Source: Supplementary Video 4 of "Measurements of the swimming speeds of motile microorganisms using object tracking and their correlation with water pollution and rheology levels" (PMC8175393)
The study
The authors film free-swimming Paramecium aurelia, a large single-celled ciliate, in small samples of water, follow each cell with an automated object tracker (MATLAB, Kalman filter), and test whether swimming speed can serve as a readout of the viscosity of the medium or of pollutants in it.

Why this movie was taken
It is the antibiotic example in the pollutant series. Cells are in lettuce-infusion medium with erythromycin added; an opening title card announces 1X and 5X the permissible limit (PL; 1X = 0.1 µg/l, 5X = 0.5 µg/l), and a closing card gives credits. No fluorescent marker is described; cells were viewed with an inverted light microscope, 5x objective, in an open PDMS well 1.3 × 1.1 mm across and 1 mm deep. Recordings were made at 15 frames/s, for 3 min per sample, at room temperature. Unsure: the layout of the two concentrations, whether tracking marks are overlaid, the playback speed, and which exposure time (0, 24 or 48 h) is shown. Many frames are repeats.

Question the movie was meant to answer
How do Paramecium cells move in water containing erythromycin at these two concentrations?

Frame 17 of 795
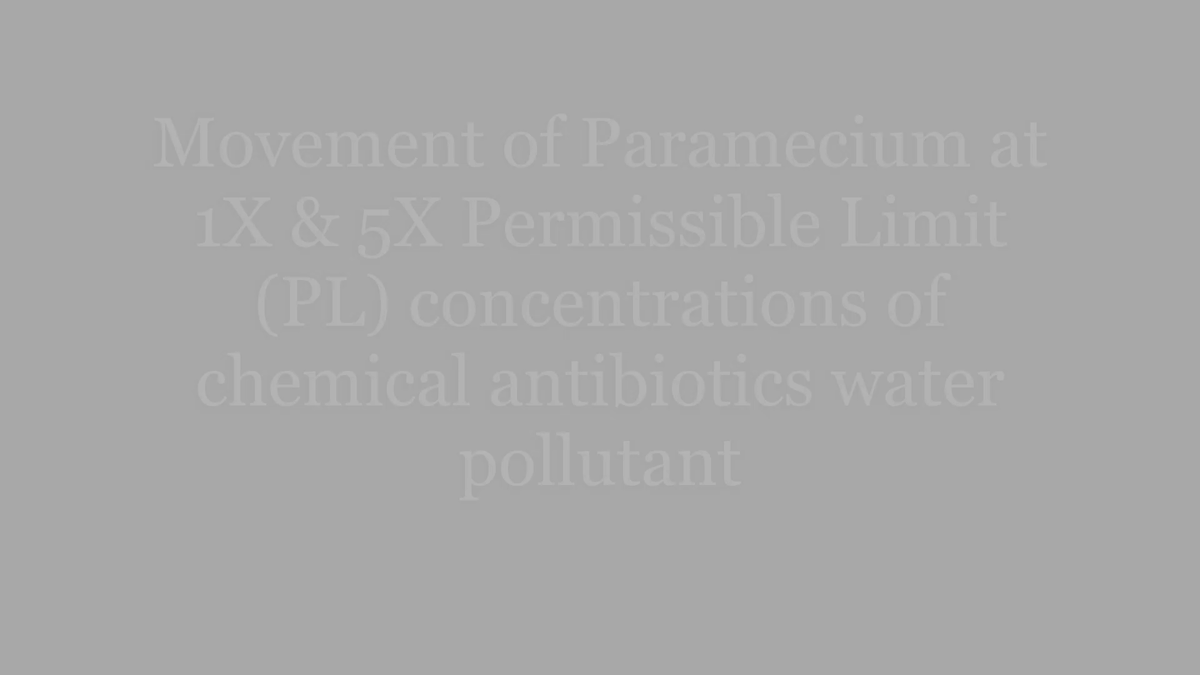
Paramecium aurelia is a single cell, a little over 100 µm long, that rows itself through water with several thousand cilia. In each cilium, dynein motors burn ATP to slide microtubules, and neighbouring cilia beat in metachronal waves that drive the cell forward along a left-handed helix. Membrane voltage does the steering: depolarization opens calcium channels in the ciliary membrane, and the calcium that enters reverses the beat, so the cell backs up, turns and sets off again. Hyperpolarization instead speeds forward swimming. At this scale viscosity dominates and coasting is negligible, so speed follows ciliary output almost immediately.

Erythromycin blocks bacterial-type ribosomes. In other work on P. aurelia, it also acts on mitochondrial ribosomes, and resistance mutations map to mitochondrial DNA. A plausible route to slower swimming is therefore gradual, through less ATP or fewer food bacteria, rather than direct ciliary poisoning. Doses of 0.1 and 0.5 µg/l are far below those used in that genetics, so any effect could be small.

The cells' present state cannot be read: only the fading title card, announcing 1X and 5X of the limit, is shown. Neither swimming nor a drug response has been observed yet.

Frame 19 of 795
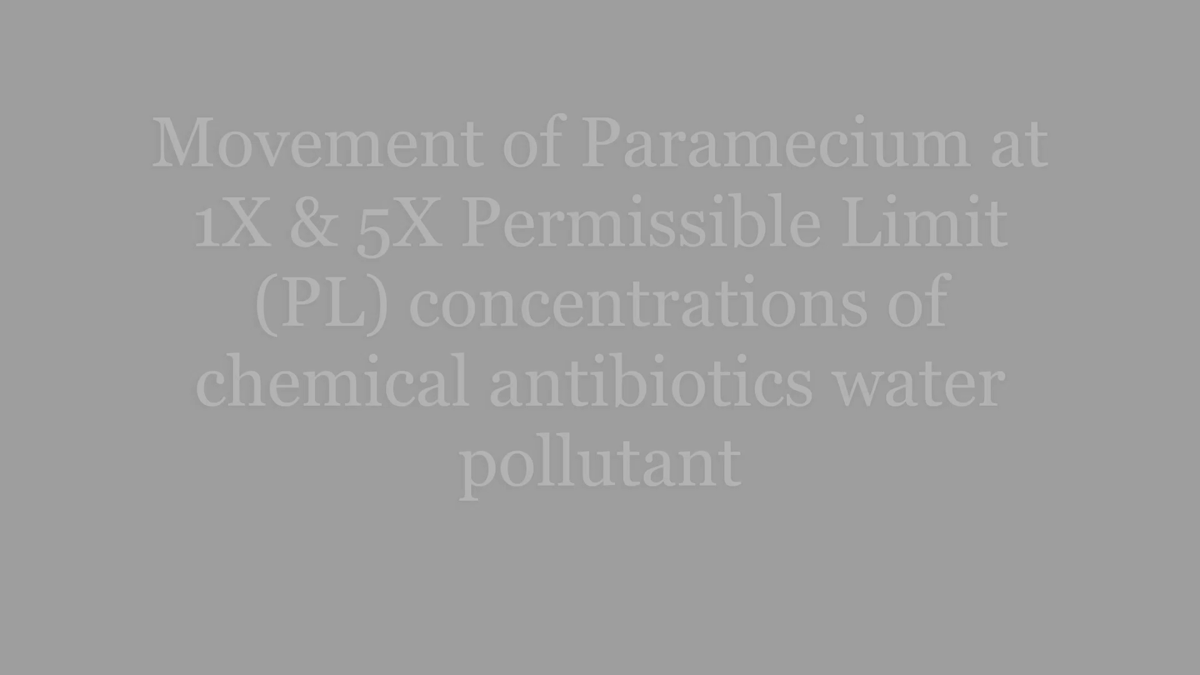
The Paramecium cells are still out of view, so nothing can be said yet about their ciliary beating, speed or turning. Only the title card is present, its text now slightly clearer, and that carries no information about the animals' physiology.

The card names two erythromycin doses and no untreated group. Once swimming appears, comparing 1X with 5X can therefore suggest whether motility differs with dose, but it cannot by itself show that either dose slows the cells relative to drug-free medium. Individual paramecia also vary in speed with their feeding state and membrane potential, and slow briefly when they back up and turn, so a few tracks would be weak evidence for a drug effect.

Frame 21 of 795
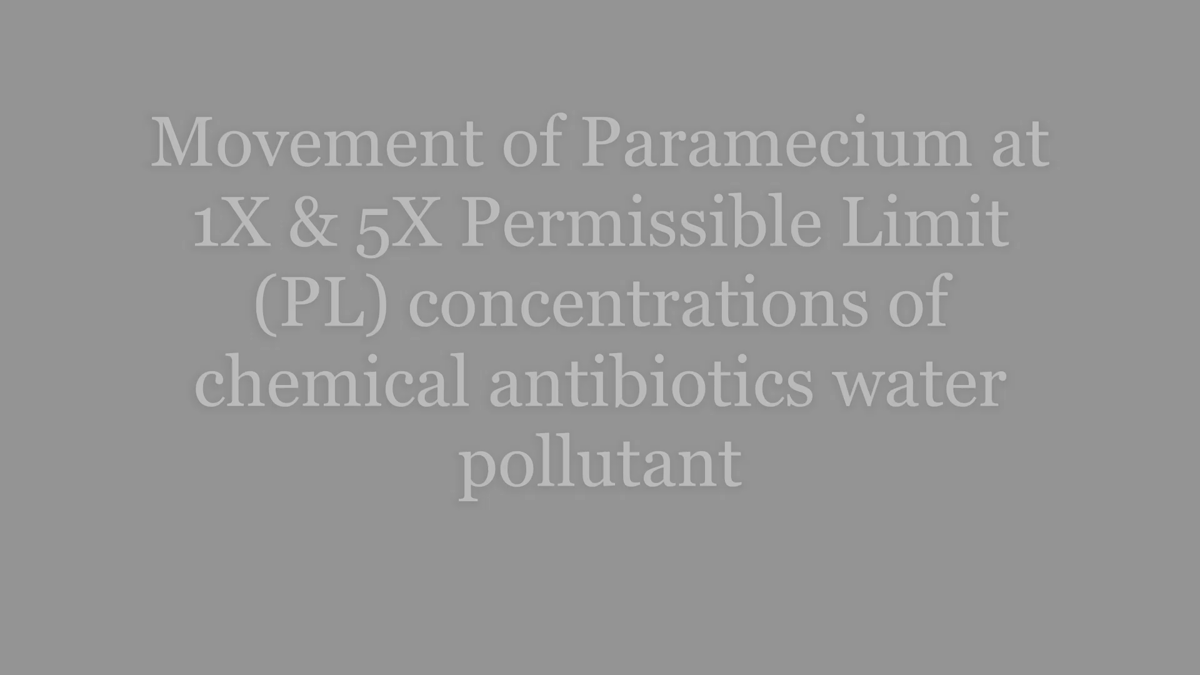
The Paramecium cells have still not appeared, so their ciliary beating, speed and turning remain unknown; only the title card's fade has advanced, which reports nothing about the animals or about erythromycin.

One point will matter once they swim. The well is only about ten body lengths across, and healthy paramecia in other work cover roughly five to ten body lengths per second, so a cell here would probably meet a wall every second or two. Touching a wall with the front end opens mechanosensitive channels, depolarizes the cell and can trigger the calcium-driven reversal already described. In arrays of pillars, however, P. tetraurelia backed up at only about 10% of contacts and otherwise slid off passively in a new direction (PMC10206458). Either way, many turns may be responses to the wall and not to the antibiotic, and speed would be best compared along straight runs away from the edges. The well's 1 mm depth also lets cells swim up or down, which would make them look slower than they are.

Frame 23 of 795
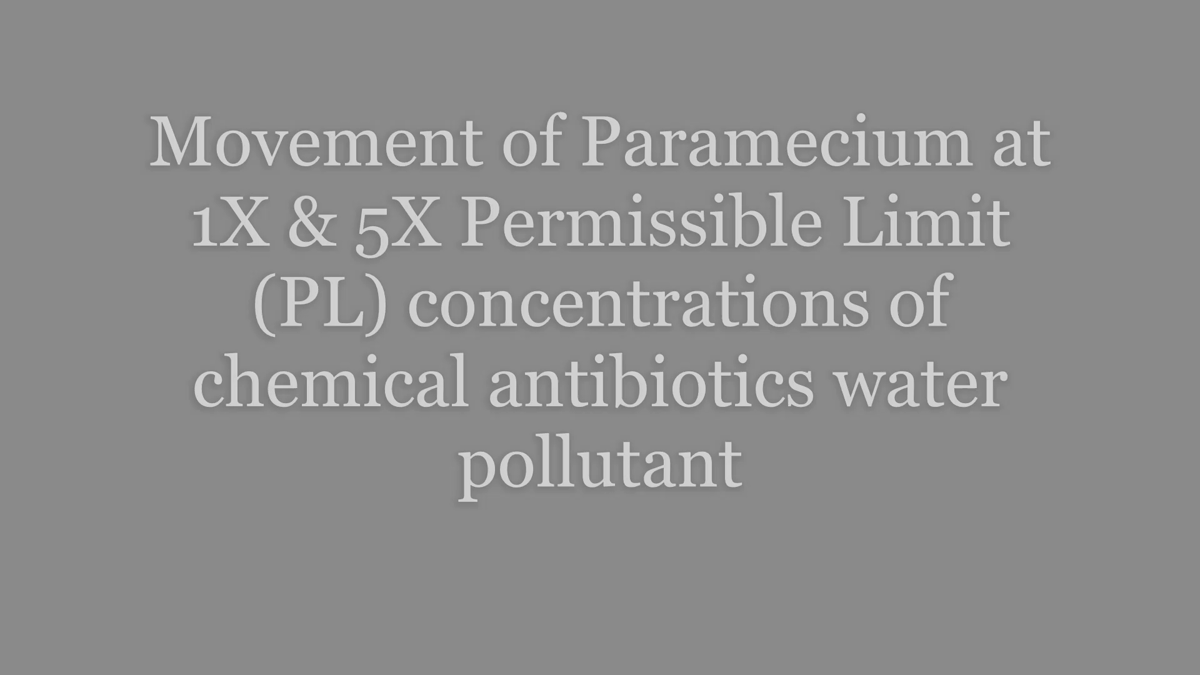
The Paramecium cells are still not in view. Only the title card has changed, becoming more legible, so ciliary beating, swimming speed and any response to erythromycin remain unknown.

When the cells appear, exposure time will limit what a speed difference could mean. If erythromycin acts by blocking mitochondrial ribosomes, respiratory-chain proteins already in place should keep making ATP until they turn over or are diluted by growth and division. Well-fed paramecia in other work divide several times a day, so such a loss could develop by 24 or 48 h but would hardly show at 0 h. An immediate change would point instead to something faster, such as altered membrane voltage or handling stress. Because the exposure time shown here is not known, swimming speed alone will not separate these explanations.

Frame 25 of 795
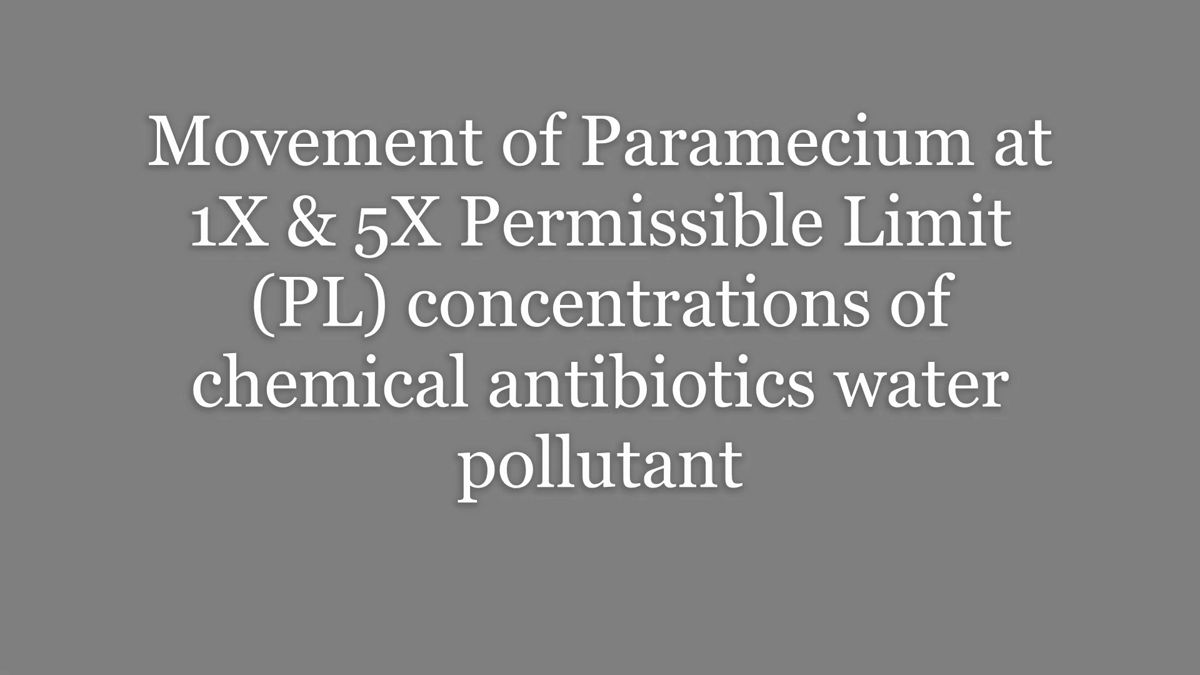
The Paramecium cells remain out of view. Only the title lettering has become clearer, so there is still no evidence about their ciliary beating, speed or turning in erythromycin.

The doses help limit later explanations. At 0.1 and 0.5 µg/l, erythromycin is only about 0.14 and 0.7 nM, far too dilute to change the viscosity of water directly. If the cells swim differently at 1X and 5X, the cause would more likely lie in their ciliary output, steering or general condition than in drag from the drug itself. The food-loss route I suggested earlier now looks weak: erythromycin generally inhibits bacteria at much higher concentrations, and the outer membrane of Gram-negative bacteria, common food for cultured paramecia, keeps much of it out. The bacteria in this infusion are not identified, so that remains an inference.

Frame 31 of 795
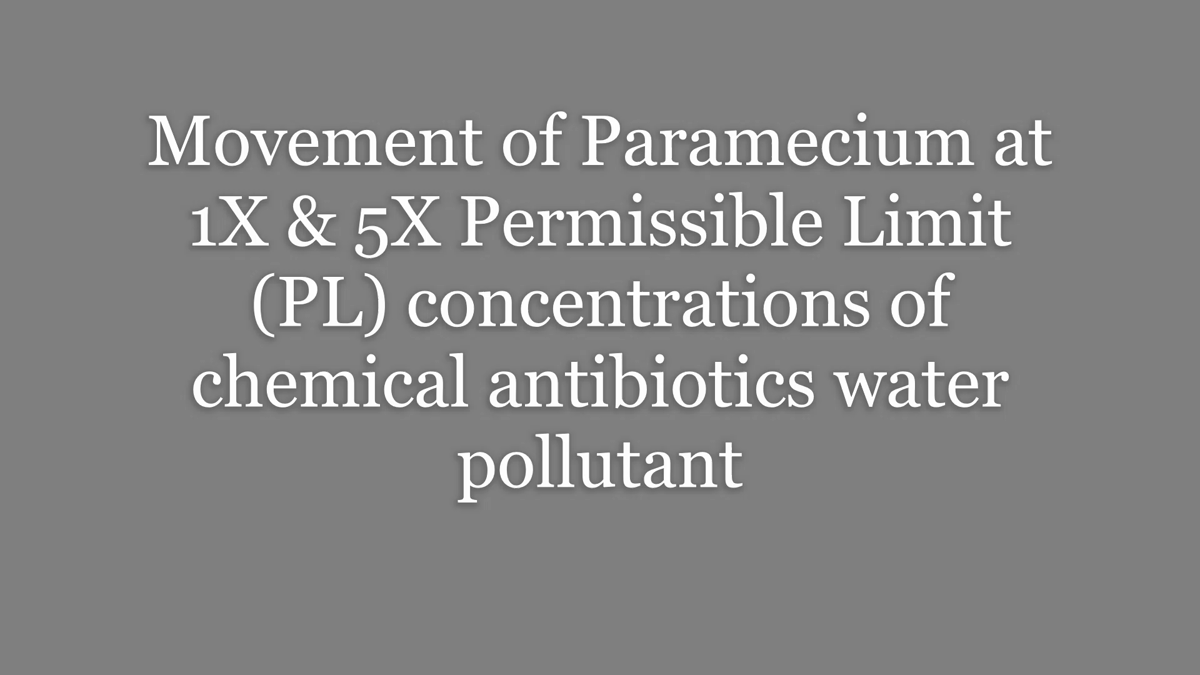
The Paramecium cells are still out of view, and the title card is unchanged over this interval, so it shows nothing about ciliary beating, steering or any response to erythromycin. The static card is not a period of cell inactivity, and the interval should not be counted as time at zero speed.

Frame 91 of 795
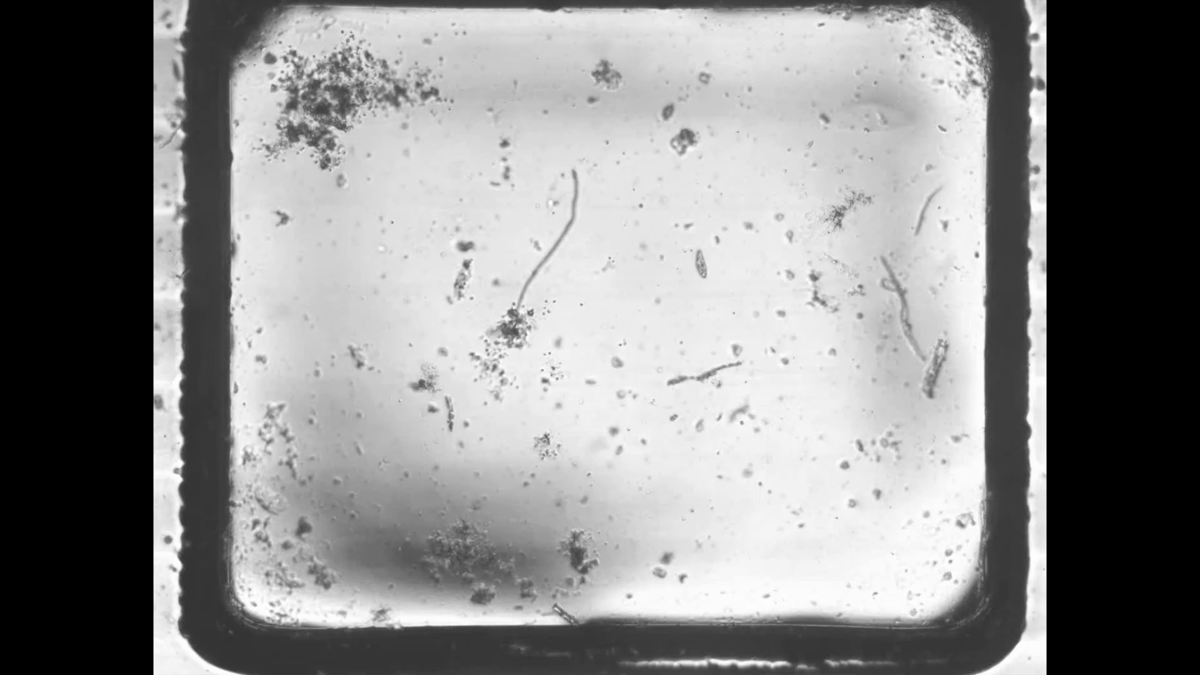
The Paramecium cells' surroundings are now visible, but one still cannot show swimming or an erythromycin response, and no label says whether this is 1X or 5X. The well holds granular clumps, probably bacterial flocs and lettuce debris, plus filaments roughly 100 to 300 µm long that could be fungal, algal or plant fibres.

Scaled to the 1.3 mm well, a granular body near one side wall is about 100 µm long, the size of a P. aurelia, though its blunt, angular outline also suits debris. A pale, blurred oval near a corner could be a cell out of focus, and the spindle in mid-well, about 50 µm, looks small for this species. Movement between frames should separate cells from debris.

The clumps extend my earlier point about walls: cells may also turn on hitting them. In other work, paramecia slow or settle against bacteria-rich surfaces (thigmotaxis), so low speed here need not mean drug damage.

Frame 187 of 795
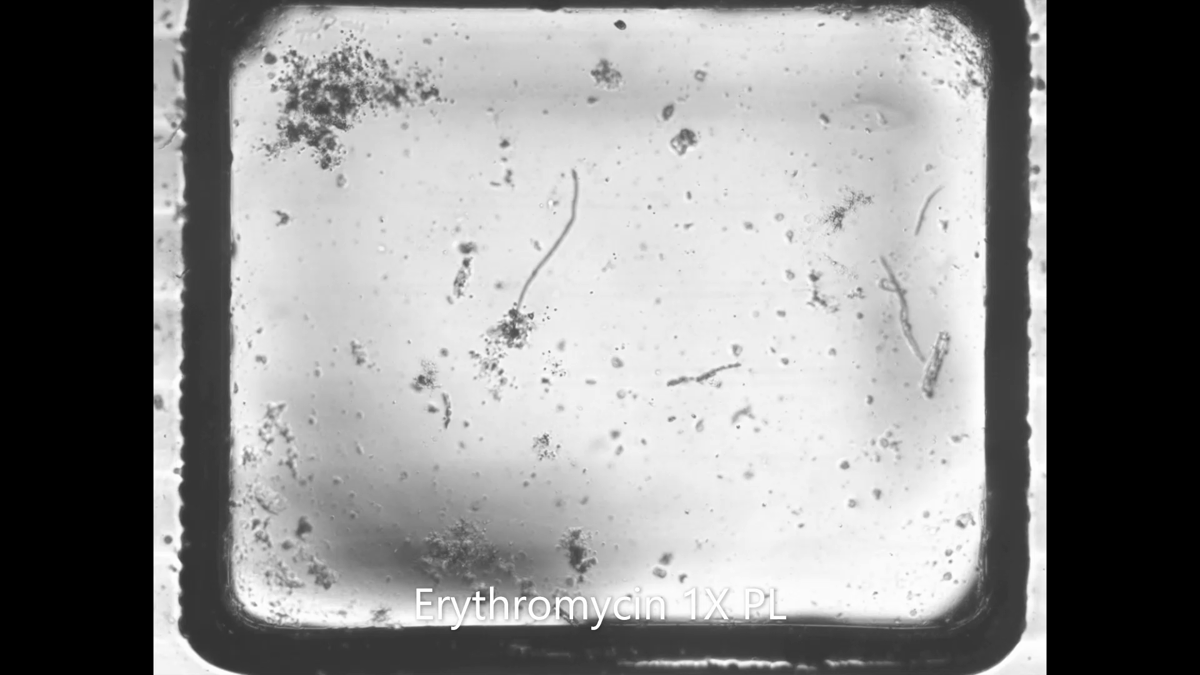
One cell is now clearly swimming in the 1X medium, so its cilia and their ATP supply still work at this dose, though without a drug-free cell this does not rule out slowing. The mid-well spindle travels to the far wall roughly in line with its long axis, while most debris beside its path stays put, which argues against drift. It covers about 90 to 120 µm per 16 frames in open water, then only about 20 µm net per 16 at the wall. With playback speed unknown, only that relative drop is safe.

Contact with the wall explains much of the drop. The cell's tip meets the wall, its body swings toward lying along it, and then the whole cell, both ends together, shifts backward by about 15 µm within a few images. It goes on turning until it appears as a short, dark dot, probably pitched toward or away from the viewer, which would hide some of its motion. Backing and then turning fits a brief avoiding reaction, so calcium probably entered the cilia on contact and reversed their beat. Voltage and cilia are not visible, and contact forces during the turn could contribute. In other work only about 10% of contacts with an obstacle triggered this reaction (PMC10206458).

The larger granular body and the pale oval never move and are probably debris. At about 55 µm, the swimmer is small for P. aurelia.

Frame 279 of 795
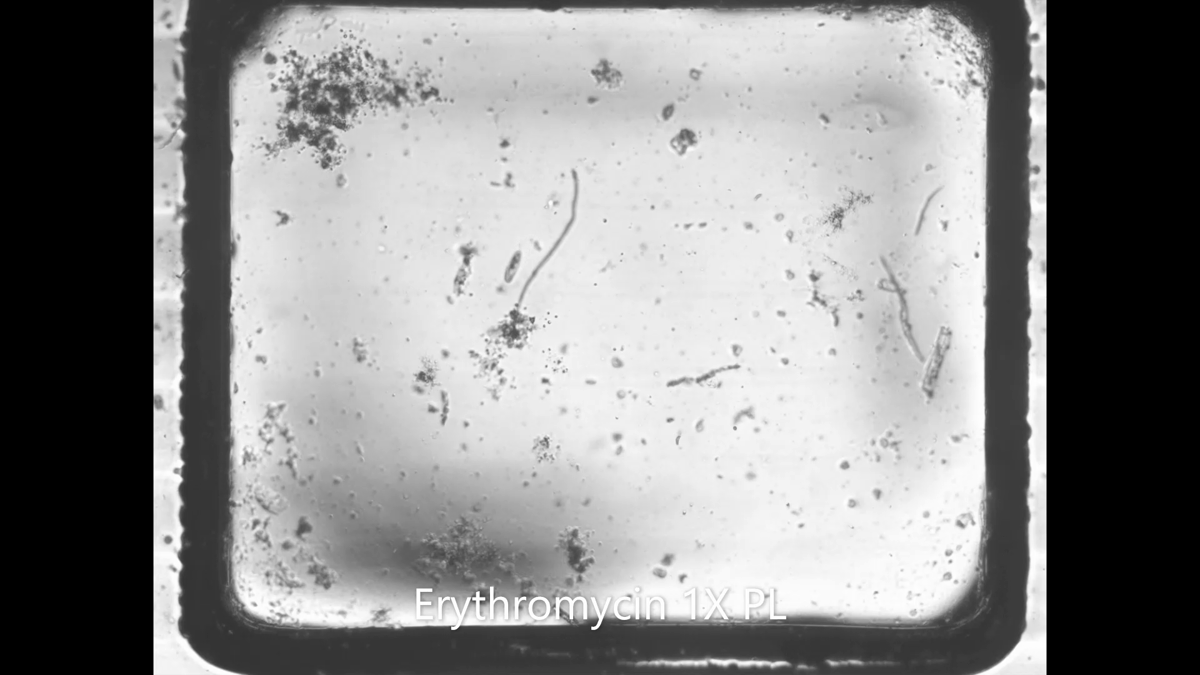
The Paramecium has turned away from the wall and swum back into the 1X medium, so contact slowed it only temporarily. From its end-on pose it noses into the wall a second time, slides along it and swings its heading through about 100° with the same end leading, now without visible backing. That fits the passive sliding seen at most obstacle contacts in other work (PMC10206458). It covers about 60 µm in 16 frames as it leaves, then reaches 95 to 120 µm per 15 to 16 frames, close to its approach speed. Recovery without any change of medium suggests that the slow phase came from reversal, turning or wall drag, not ATP failure.

Its long axis now follows its path, and because the end that leads is the one that first met the wall, that end is probably the anterior. It passes alongside the fixed filament without stopping, but its advance roughly halves for about a dozen frames near the filament's free end and then recovers. Local drag, motion in depth or a brief dip in ciliary output would each fit. At roughly 60 µm, the body is still small for P. aurelia.

A body of about 20 to 25 µm also advances steadily, about 25 µm per 15 frames, while nearby debris stays put. It is probably another, smaller protist, and should not be counted as a drug-slowed Paramecium.

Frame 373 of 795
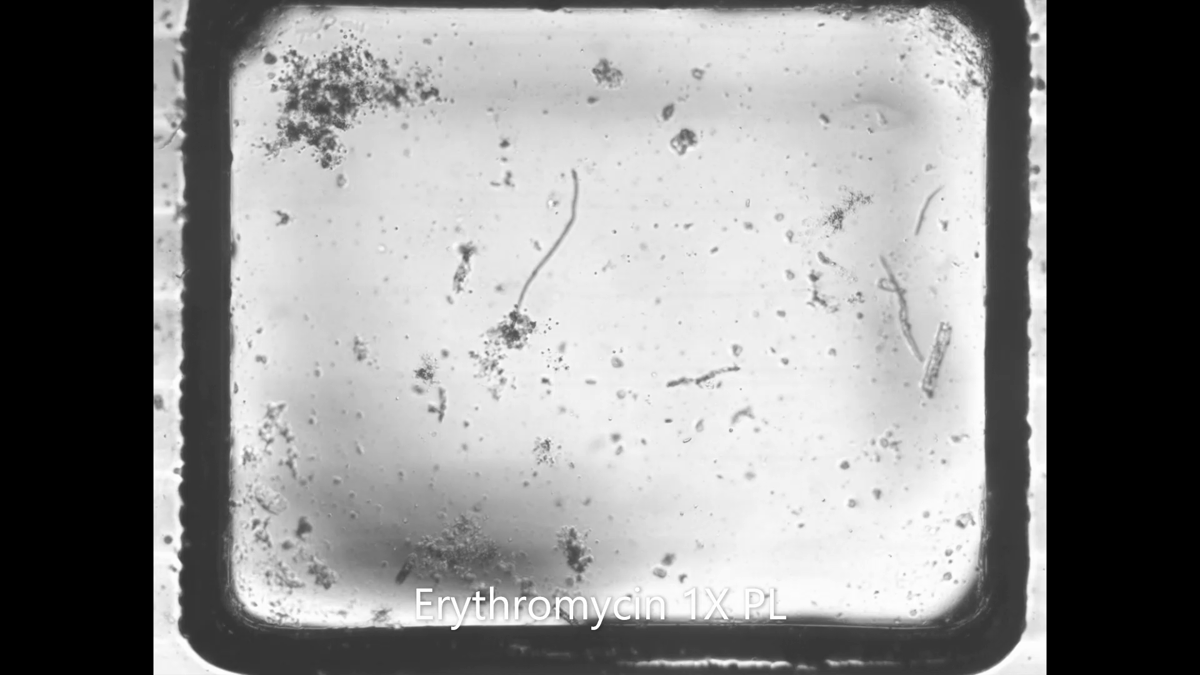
The Paramecium keeps its cilia driving it forward across most of the 1X well, covering about 570 µm on a nearly straight course with no visible backing. Such persistence suggests that the membrane stays mostly out of the calcium-driven reversal state, although a brief reversal could have been missed.

Its advance dips only modestly, from about 95 to 80 µm per 16 frames, as it passes the clump at the filament's base, then rises to about 105; unevenly repeated frames can make such dips look larger. It looks tapered at the slow point, so it may have rolled or pitched in depth, though drag or contact with the clump is possible. The heading swings from oblique to straight and back to oblique, which could be one turn of the helix or gentle steering.

It then crosses the large floc near the wall at about 90 to 100 µm per interval without settling, perhaps at another depth, so thigmotactic slowing is not evident here. Repeated frames still prevent conversion to true speed.

